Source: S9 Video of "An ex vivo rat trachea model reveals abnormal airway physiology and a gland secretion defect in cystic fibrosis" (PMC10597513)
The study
The authors open excised tracheae from wild-type and CFTR-/- Sprague-Dawley rats (at least 6 months old), pin them on a gelatin sponge with the lumen exposed, keep them in culture, and image the airway surface, mucus and glands.

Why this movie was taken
It is the vehicle control for a 72-hour treatment with 20 µM CFTR inhibitor 172; the trachea is wild type. It is a single-panel, greyscale, cross-sectional view by micro-optical coherence tomography (µOCT), with no dye or label: brightness is reflected light. The method is used to measure airway surface and periciliary liquid depth, movement of native particles in the mucus layer, and ciliary beating. Acquisition is stated as 40 frames per second; the playback rate is not given. No clock, scale bar or label is visible in the supplied frames.

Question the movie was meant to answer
What do the surface layers of a control trachea look like after 72 hours with vehicle, and is there any movement of cilia or of particles above the surface?

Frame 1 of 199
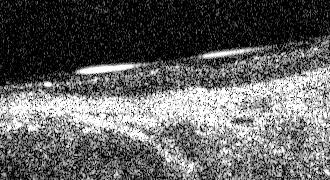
The wild-type trachea is seen in cross-section, lumen uppermost, after 72 hours in culture with vehicle. In a working airway, ciliated cells beat in a thin periciliary liquid and push along the mucus supplied by goblet cells and submucosal glands. CFTR releases chloride and bicarbonate, water follows, and the secretions stay hydrated and can unfold. The inhibitor arm blocks that channel; here CFTR should be free to work, so this tissue sets the baseline for liquid depth, ciliary beating and particle transport.

The wall still looks layered. A weakly scattering band faces the lumen and thins toward one end of the section; it probably holds liquid and cilia above and epithelium below, but one frame cannot place the boundary between them. Beneath it, the strongly scattering layer fits collagen-rich lamina propria and submucosa, with a small dark cleft that could be a vessel or gland space. The oblique bright boundary deeper down may be perichondrium over cartilage.

Two smooth, intense streaks most likely mark the air–liquid interface where it faces the beam, with a narrow darker gap beneath the one enlarged. Such a dark layer fits periciliary liquid, which scatters little in µOCT, while mucus and ciliary tips scatter more (PMC3553101). Any mucus would lie under this interface, where no separate blanket stands out. The small bright body at the thinner end also sits beneath the film. One frame cannot show whether the cilia beat.

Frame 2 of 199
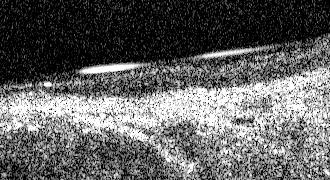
The airway surface shifts slightly while the wall beneath it holds still, so the change is in the superficial layers and not a drift of the whole trachea. The cleft and the oblique deep boundary keep their places. One surface reflection slides a short way along the slope, while the other stretches and thins. Because they do not move as a matched pair, the liquid surface has probably changed tilt slightly, moving its glints, rather than carrying two objects along. Beating cilia could ripple it this way, but so could flow or vibration. If these are consecutive acquisition frames, 25 ms is only part of a typical beat, so rhythm cannot be judged yet.

The small bright body at the thinner end stays put, with no sign of transport. Fine texture in the weakly scattering band changes more than in the layer below, so mobile mucus or liquid may contribute to it, though noise is also likely. The dark gap I noted earlier is too indistinct to use as liquid depth.

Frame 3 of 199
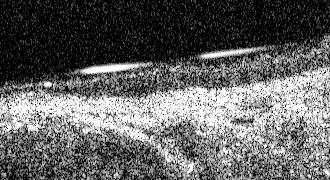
The airway surface is close to steady over this interval, with no cilia or mucus resolved at work. The reflection toward the thinner end stays almost where it was. The other shortens slightly without moving along the slope, which fits a small change in the tilt or curvature of the liquid surface better than mucus being carried. The shift seen one frame earlier has not continued in one direction, so it gives no support for transport; a ciliary ripple, vibration or flicker all remain possible.

The small bright body again holds its place a little below the liquid surface, so it is probably lodged in the tissue or in material resting on it, and says little about movement in the film above. Grains in the upper part of the weakly scattering band keep changing more than equally bright tissue deeper in the wall, so the difference is not just noise or saturation. Cilia or mucus moving there would do this, though no stroke can be followed.

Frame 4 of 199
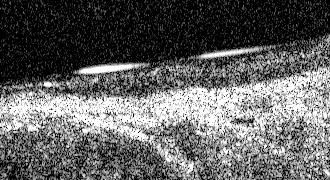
The airway surface makes only a very small adjustment, and nothing shows the cilia carrying mucus. The reflection nearer the thinner end slips slightly toward that end, while the other stays almost where it was and the cleft and deep boundary stay fixed. The two stretches of surface are therefore not tilting together, and the film is not being swept along as a sheet; a small local change in its slope fits better. The bright body stays put beneath the film, where it would not be expected to follow moving liquid.

The slip is barely larger than the earlier flicker, so I would not call it flow. Both reflections keep smooth outlines, with no visible fine ripple from ciliary beating, but ciliary tips submerged under a calm film could beat without disturbing it. The weakly scattering band keeps its thickness, so there is no sign of swelling or liquid loss.

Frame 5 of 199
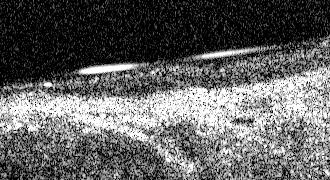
The airway surface shows only another small, local adjustment over this interval. The reflection over the thicker tissue keeps its bright core as its faint ends lengthen slightly, while the one nearer the thinner end hardly changes. Steady mucus transport should keep moving features one way; small, unmatched changes fit a liquid film whose slope fluctuates locally, or plain flicker.

The small bright body stays put under the film, and the layers below keep their thickness and positions. Grains in the upper part of the weakly scattering band change again, while its base holds the same pattern, so the moving material probably lies on top of the epithelium. Five frames, about 0.1 s, cannot establish a beat: a small, fast stroke beneath the film could still be missed, so this is not evidence that the cilia have stopped.

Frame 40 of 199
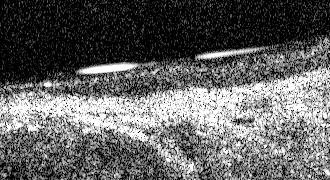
The ciliated surface is working locally: over the past 0.9 s, at the stated acquisition rate, many small patches beneath the film flicker in a regular rhythm. Patches covering about two-fifths of the section's width show it, most at 7–12 Hz and typically near 9 Hz. Swine trachea imaged by µOCT beats near 10.5 Hz (PMC3553101). Different patches keep different rates, which fits separate groups of ciliated cells; shaking of the whole specimen would give one shared rate. The same rhythm reaches the wall below the patches, probably because moving cilia alter the light passing through them. Single strokes are still not resolved.

The liquid film above responds gently. The reflection over the thicker tissue lets its lower end spread along the slope and draw back, with its strongest rhythm near 8 Hz and a weaker one near 11 Hz, so beating beneath is probably rocking the film. Nothing is carried along: both reflections are back close to where they were. The bright body stays in place beneath the film, and the layers keep their thickness, with no measurable swelling or thinning.

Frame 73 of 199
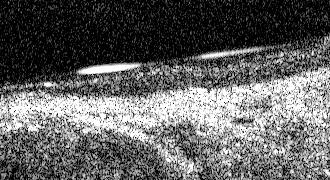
The ciliary rhythm continues over the next 0.8 s without net transport. Patches covering nearly a third of the section's width flicker at about 7–12 Hz, again each at its own rate. The lower end of the reflection over the thicker tissue sharpens, fades to a tail and sharpens again, with its strongest rhythms between about 7 and 10 Hz. That recurrence at ciliary rates makes local rocking of the film by cilia the best reading; vibration of the specimen would be shared by all patches. The cleft and deep boundary stay still.

The grains that change fastest lie between the film and the steadier epithelium, where mucus and cilia belong, and none can be followed along the surface. The two reflections stay on nearly the same stretches, and the bright body stays lodged beneath the film. The layers keep their thickness, consistent with stable hydration, though liquid depth in micrometres cannot be given without a scale.

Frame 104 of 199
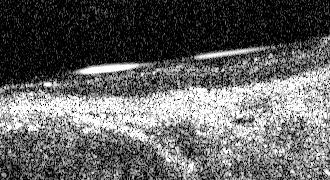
Cilia probably keep beating under the film, with no net transport. Over the last 0.8 s, patches across about a quarter of the section flicker at roughly 7–13 Hz. The lower end of the reflection over the thicker tissue swings mainly at 8–10 Hz.

The latest swing involves both reflections: their lower ends draw in slightly, spread together toward the thinner end, then pull back. Taken over the whole interval, however, the two lower ends are almost uncorrelated, so this shared swing is probably a coincidence and does not mean the whole film is tilting. Patches of cilia beating at different rates should rarely coincide like this, and metachronal waves in other airways also put neighbouring cells out of phase (PMC11444503).

The bright body holds its place beneath the film, no grain travels along between film and epithelium, and the layers keep their thickness, consistent with a steady fluid balance. The cleft and deep boundary hold their places.

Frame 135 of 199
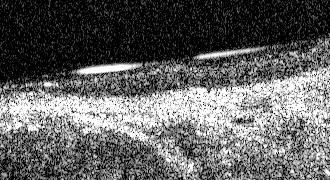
The whole specimen is jolted in this interval, about 0.4 s before this frame. Around frames 117–121, and most at 118, the speckle of the entire wall changes and then recovers without sliding within the section, so the trachea probably moved briefly out of the imaging plane. This came from outside the surface layers and is not ciliary work. It also hides the ciliary rhythm, which shows in only about a tenth of the section here.

As the wall settles, a bright grain appears in the liquid film beyond the upper reflection, toward the thicker end. It is brightest at frames 122–124, fades away by about frame 133, and does not move along the surface in those 0.3–0.4 s. It could be a particle in the liquid or mucus that drifted through the plane, or a brief reflection from a changed film. Either way it gives no evidence of transport.

At the end of the interval the two reflections move out of step: the lower end over the thicker tissue sends a faint tail toward the thinner end while the other tightens, as expected if the film's slope changes locally. The bright body stays lodged beneath the film and the layers keep their thickness.

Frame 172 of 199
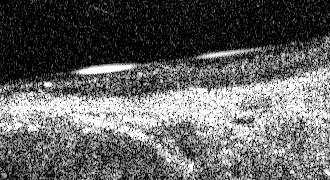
The ciliary rhythm is clear again over the last 0.9 s, at the stated acquisition rate: patches across nearly a quarter of the section flicker at about 6.5–13 Hz, and no grain is carried along. The lower end of the reflection over the thicker tissue fades into a tail and sharpens again, mostly at 6–10 Hz. This fits ciliated cells rocking the film, and the two reflections show almost no shared timing, so the film is not moving as one.

A slower change has begun on top of this. The reflection over the thicker tissue grows dimmer and smaller, losing about a seventh of its bright area, while the one nearer the thinner end does not. The film over the thicker tissue is probably changing its slope, or its surface is becoming less mirror-like; slight drainage or evaporation is possible, but the layers beneath show no matching change in thickness.

The faint liquid surface passes above the bright body, which lies at the top of the steady tissue, so its stillness says little about transport in the overlying liquid.

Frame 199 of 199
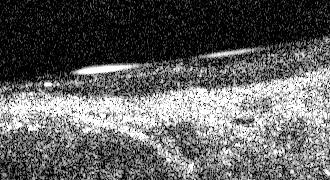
The airway surface ends the movie with cilia probably still beating beneath the film and nothing seen carried along it. Patches across nearly a third of the section flicker at about 7–10 Hz. Over the thicker tissue, the lower end of the reflection spreads toward the thinner end, then draws back within a few frames; the other reflection mainly lengthens and shortens at its upper end, so the two still do not move as a pair.

The film has not simply returned to its starting state. The reflection over the thicker tissue keeps fading and its bright area is now about a third smaller than at the start, while the other has slid slightly toward the thinner end. This fits a slow local change in the slope of the film. A smaller jolt of the whole wall, near frame 190, does not explain a fade that began earlier.

Bright grains come and go from one frame to the next in the upper part of the weakly scattering band, while its base keeps its pattern. The upper part therefore holds cilia, probably with liquid and mucus, and the steady base is the epithelium. The layers keep their thickness over these few seconds, too short a test of hydration, and the absence of trackable particles does not show that transport has failed.

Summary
In a working airway, CFTR-dependent secretion keeps the surface liquid hydrated, so cilia can beat and carry mucus. This wild-type trachea, after 72 hours in vehicle, keeps a layered wall: a smooth air–liquid surface, a weakly scattering layer whose grains change completely between frames, a steadier layer that is probably epithelium, then a dense layer fitting lamina propria and submucosa. The changing layer, probably liquid with cilia and perhaps mucus, takes up about 40–55% of the distance from film to dense layer over the thicker tissue, and its lower boundary holds through the movie. Small patches beneath the film flicker at about 6–14 Hz at the stated rate, typically near 9 Hz, each patch with its own rate. This local pattern is good evidence of ciliary beating, although single strokes are not resolved. The film rocks gently above it without net travel. The whole wall is briefly jolted around frames 117–121 and slightly near 190, and from about frame 130 the reflection over the thicker tissue fades, ending about a third smaller.

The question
The movie answers most of this. The surface layers are clear throughout (frames 1 to 199): an intact-looking wall under a continuous liquid film, with no separate thick mucus blanket. Without a scale, depth can be given only as a share of the wall, not in micrometres. Cilia very probably move: 0.8–0.9 s intervals show rhythmic patches over about a quarter to two-fifths of the section, except frames 105–135, where the jolt masks them, and rhythms of this kind vanish when the frames are put in random order. Particle transport is not seen. One bright grain appears in the film at about frames 119–133 but stays in place, and no other grain can be followed. The small bright body lies beneath the film, at the top of the steady tissue, so it cannot report transport. Absence of tracers, or motion too fast or out of plane, would look the same, so failed transport is not shown. This control alone says nothing about the inhibitor's effect.

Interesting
1. The changing layer beneath the film seems almost absent in the paper's inhibitor movie, where steady tissue reaches nearly to the surface, although rhythmic patches remain there. This would fit loss of surface liquid without loss of beating. Confidence is low, with one site per arm. Depth measured at many sites in several animals would test it.

2. Neighbouring patches beat at different rates, from about 6 to 13 Hz, some holding their rate through the movie. Ciliated cells may be poorly coordinated after culture, or the section may cross separate groups of cells. Confidence is moderate for the mosaic, low for its cause. In human bronchi, transport is faster where beating is metachronal (PMC11444503), so faster acquisition with added beads would show whether this mosaic moves mucus well.

3. The reflection over the thicker tissue fades late while the other persists. Slow drainage, evaporation or tilting of the film could do this. Confidence is low. Longer recording in humid air, with the same site imaged repeatedly, would separate them.

